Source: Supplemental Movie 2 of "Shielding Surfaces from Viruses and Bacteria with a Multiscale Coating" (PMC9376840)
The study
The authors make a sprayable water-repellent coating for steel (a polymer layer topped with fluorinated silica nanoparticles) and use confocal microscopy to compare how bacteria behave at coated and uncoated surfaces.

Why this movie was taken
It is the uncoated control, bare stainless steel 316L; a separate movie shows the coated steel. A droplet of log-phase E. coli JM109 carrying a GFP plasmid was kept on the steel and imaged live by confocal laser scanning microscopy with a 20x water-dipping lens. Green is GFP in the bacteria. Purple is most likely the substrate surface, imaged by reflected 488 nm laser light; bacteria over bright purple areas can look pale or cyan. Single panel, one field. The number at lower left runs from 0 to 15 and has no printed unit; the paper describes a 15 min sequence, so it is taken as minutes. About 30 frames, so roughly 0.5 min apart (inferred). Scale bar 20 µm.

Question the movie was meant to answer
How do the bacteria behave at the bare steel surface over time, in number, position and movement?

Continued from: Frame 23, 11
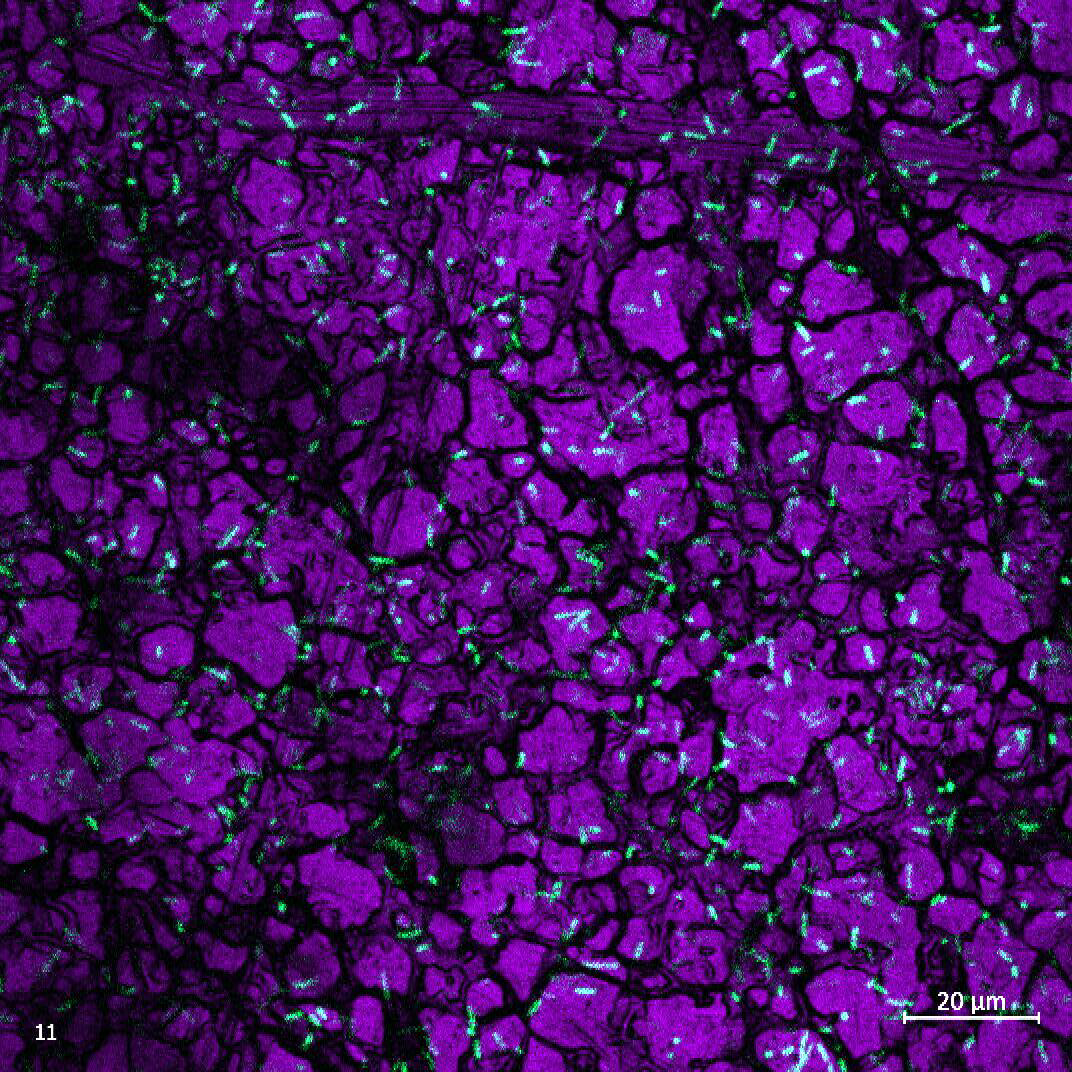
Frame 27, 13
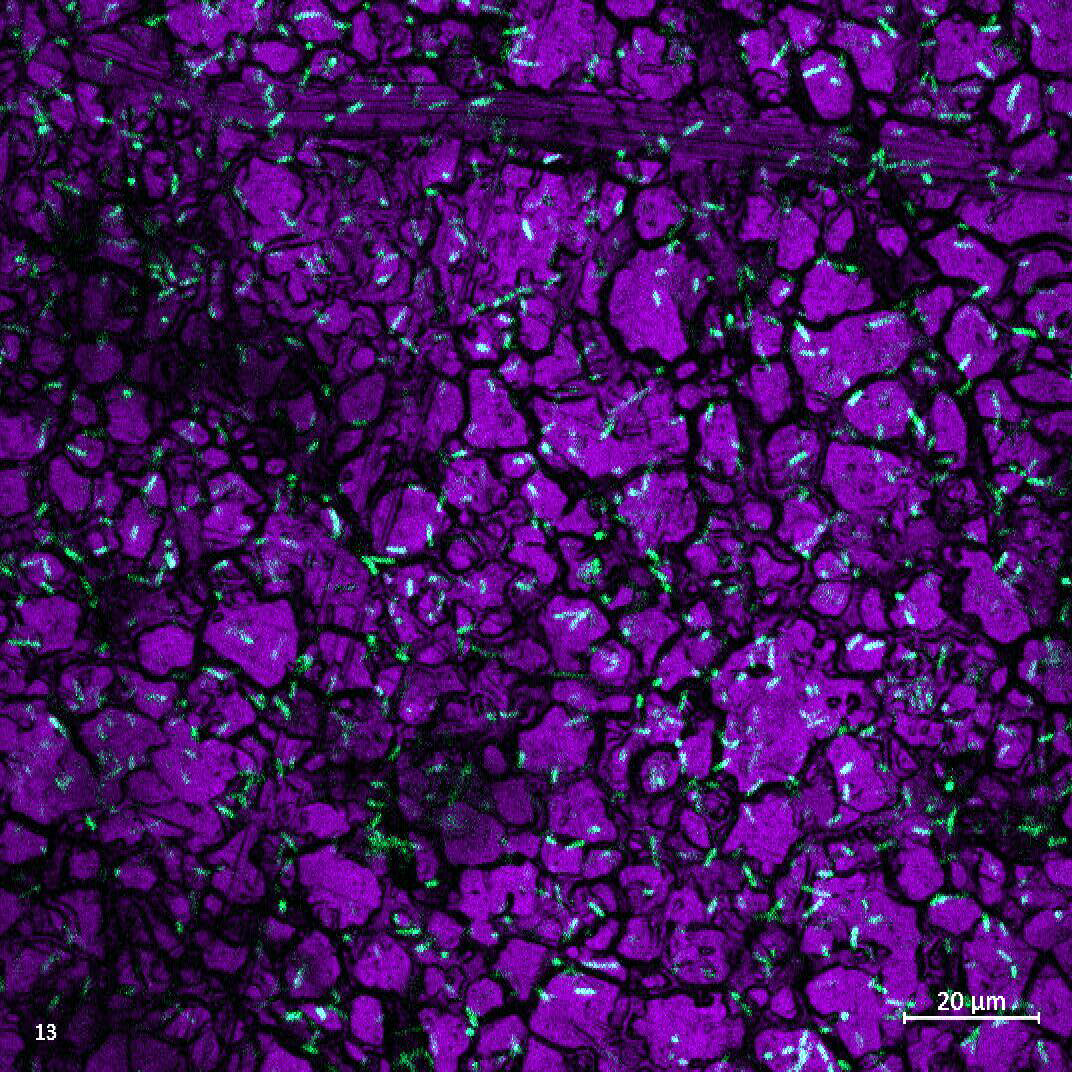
The steel's E. coli population is still climbing, by about an eighth since clock 11, even though most individual landings are quickly offset by departures. A newcomer on the large grain left of the V pair shows how a cell becomes held. Several earlier visitors touched this grain and left, but this one arrived speckled, then sharpened into a rod that kept its place and tilt, and a second cell now lies beside it. Its wobble probably faded as extra contacts formed.

Other contacts fail. The neighbouring smaller grain lost its compact cell, the flat grain above the V lost a sharp rod, and a rod visited a grain near the dark groove for under a minute. The V, the top-edge pair and the bottom-edge pair remain fixed.

Signal in the dark groove has branched into overlapping smears and short rods, suggesting several loosely held cells gathering there. Shelter from liquid motion may help, but no biofilm matrix is shown.

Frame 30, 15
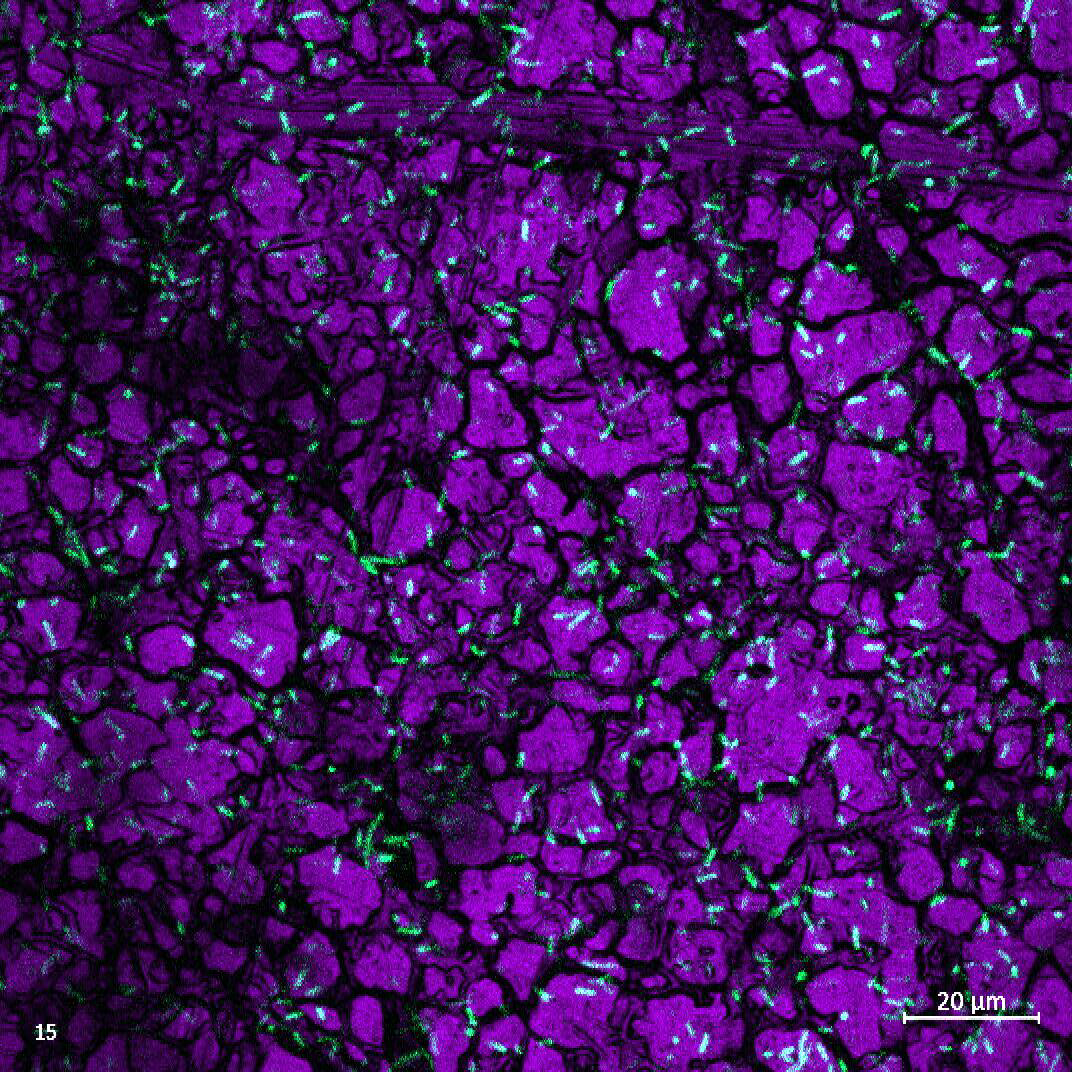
The E. coli layer ends the movie still exchanging cells with the liquid and still growing, with gathering in a few places. In the dark groove, the earlier smears resolve into several distinct rods, supporting several crowded, loosely held cells there, now moving less or lying closer to focus. On the large grain left of the V pair, more rods sit around the cell that settled earlier, and the loose group on a bottom-edge grain looks denser. Rods also land on the grain below the V.

Losses continue alongside: the round grain in its dark ring lost its wobbling cell, and a bright rod beside the groove upper left of the V vanished. The V and the compact, possibly upright cell stay anchored, and the filamentous cell has kept one angle since about clock 8. A rod on the scratch and one on the large grain at upper right have pivoted at the same spot since clock 0, so a loose hold can also last.

Over 15 minutes, the number of cells on bare steel rose more than threefold, from about 190 to about 660, mostly as single cells. Cells that could double at most about once every 20 minutes cannot explain this, so recruitment from the liquid dominates. About half of the cells seen at clock 0 still have a cell at the same spot. Contacts range from visits under half a minute to lasting attachment. The clusters could seed microcolonies, but the movie shows no biofilm.

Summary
E. coli reaches bare steel from the droplet, probably mainly by settling and Brownian motion because JM109 is almost non-motile in other work (PMC8755817), then passes through contacts of differing strength. At clock 0, about 190 scattered single rods already sat on grain faces and in grooves. From then on the number in view rose almost linearly, by about 30 cells a minute, to about 660 at clock 15. Most landings failed, but a minority stayed, so cells found at one spot in most scans over about two minutes also rose, from about 135 near clock 1 to about 340 near clock 14. The two rods near the centre, parallel at clock 3, formed a V by clock 5 and still held that shape at 15. The pairs near the top and bottom edges also kept their places. By clock 15 several rods occupied the large grain left of the V, bare at 0, and rods resolved within the dark groove below it.

Recruitment dominates, since a more than threefold rise in 15 minutes is too fast for growth and its steady, straight-line course fits a constant supply from the liquid. Some division cannot be excluded, but in other work E. coli newly attached to plastic did not replicate for the first two hours (PMC4604555). No biofilm matrix is visible.

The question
The movie answers it largely. Number: visible cells increase more than threefold, and held cells about 2.5-fold. Position: cells spread over faces, scratch and grooves, with local gatherings by 11-15, including a group on a bottom-edge grain already present at 2-3. Movement: two behaviours coexist. About 60% of cells in one scan have a cell at the same spot half a minute later, and this barely falls over five minutes; about half of the clock 0 spots are still occupied at 15. In contrast, five in six or more newly seen cells have gone from their spot by the next scan. Between these extremes, some rods pivot in place for minutes.

Half-minute sampling in one plane cannot reliably separate detachment from defocus or replacement, so the visitors include cells passing near the surface. The steel's dim patches, some still present at 15, bias local counts. In Supplemental Movie 3, cells are also dense and increasing, but almost none keep their spot for half a minute, so what sets the bare steel apart is holding, not the mere presence of cells. That comparison assumes similar imaging, and the identity of its surface is not confirmed here.

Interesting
1. Attachment may strengthen with residence. Cells already present for three scans stay to the next more than nine times in ten, against about one in six for newcomers. Single cells show the same course: the V's pivoting cell, the rod on the large round grain (swinging before clock 3, fixed after) and a speckled newcomer left of the V all became still. Extra contacts could explain this, as shown for other bacteria whose multiple reversible tethers make adhesion firm (PMC5491521), but so could a mixture of sticky and non-sticky cells. The two rods that pivot from 0 to 15 show that strengthening is not inevitable. Confidence is moderate. Fast tracking of dwell time and angle, in this strain and in fimbrial (*fimA* or *fimH*) and flagellar (*fliC*) mutants, would separate these.

2. An unusually long, faint cell, about 8 µm against a median near 2.4 µm, arrived by clock 2.5 below the large round grain, turned in place until about clock 7, then held one angle to the end. A filamentous cell with more length to make contacts could anchor this way. Confidence is high in the motion and moderate in the identity. A membrane and DNA stain would tell a filament from a chain.

3. Some cells may stand on one pole. A compact spot well to the right of and slightly above the V is present from clock 0 to 15, and another, above the V, appears at about clock 5.5 just after a longer rod there disappears. Polar anchoring is plausible, but short cells or, for the first, reflective debris could look similar. Confidence is low. Z-stacks with a membrane dye would show their height and identity.

4. Cells gather locally in the dark groove, on the bottom-edge grain and on the large grain left of the V. Shelter, local surface chemistry or neighbours could retain them, or chance could. Confidence is moderate that they gather and low on the cause. Counts per area against random placement, surface topography maps, controlled flow, and a comparison with motile and killed cells would separate these.

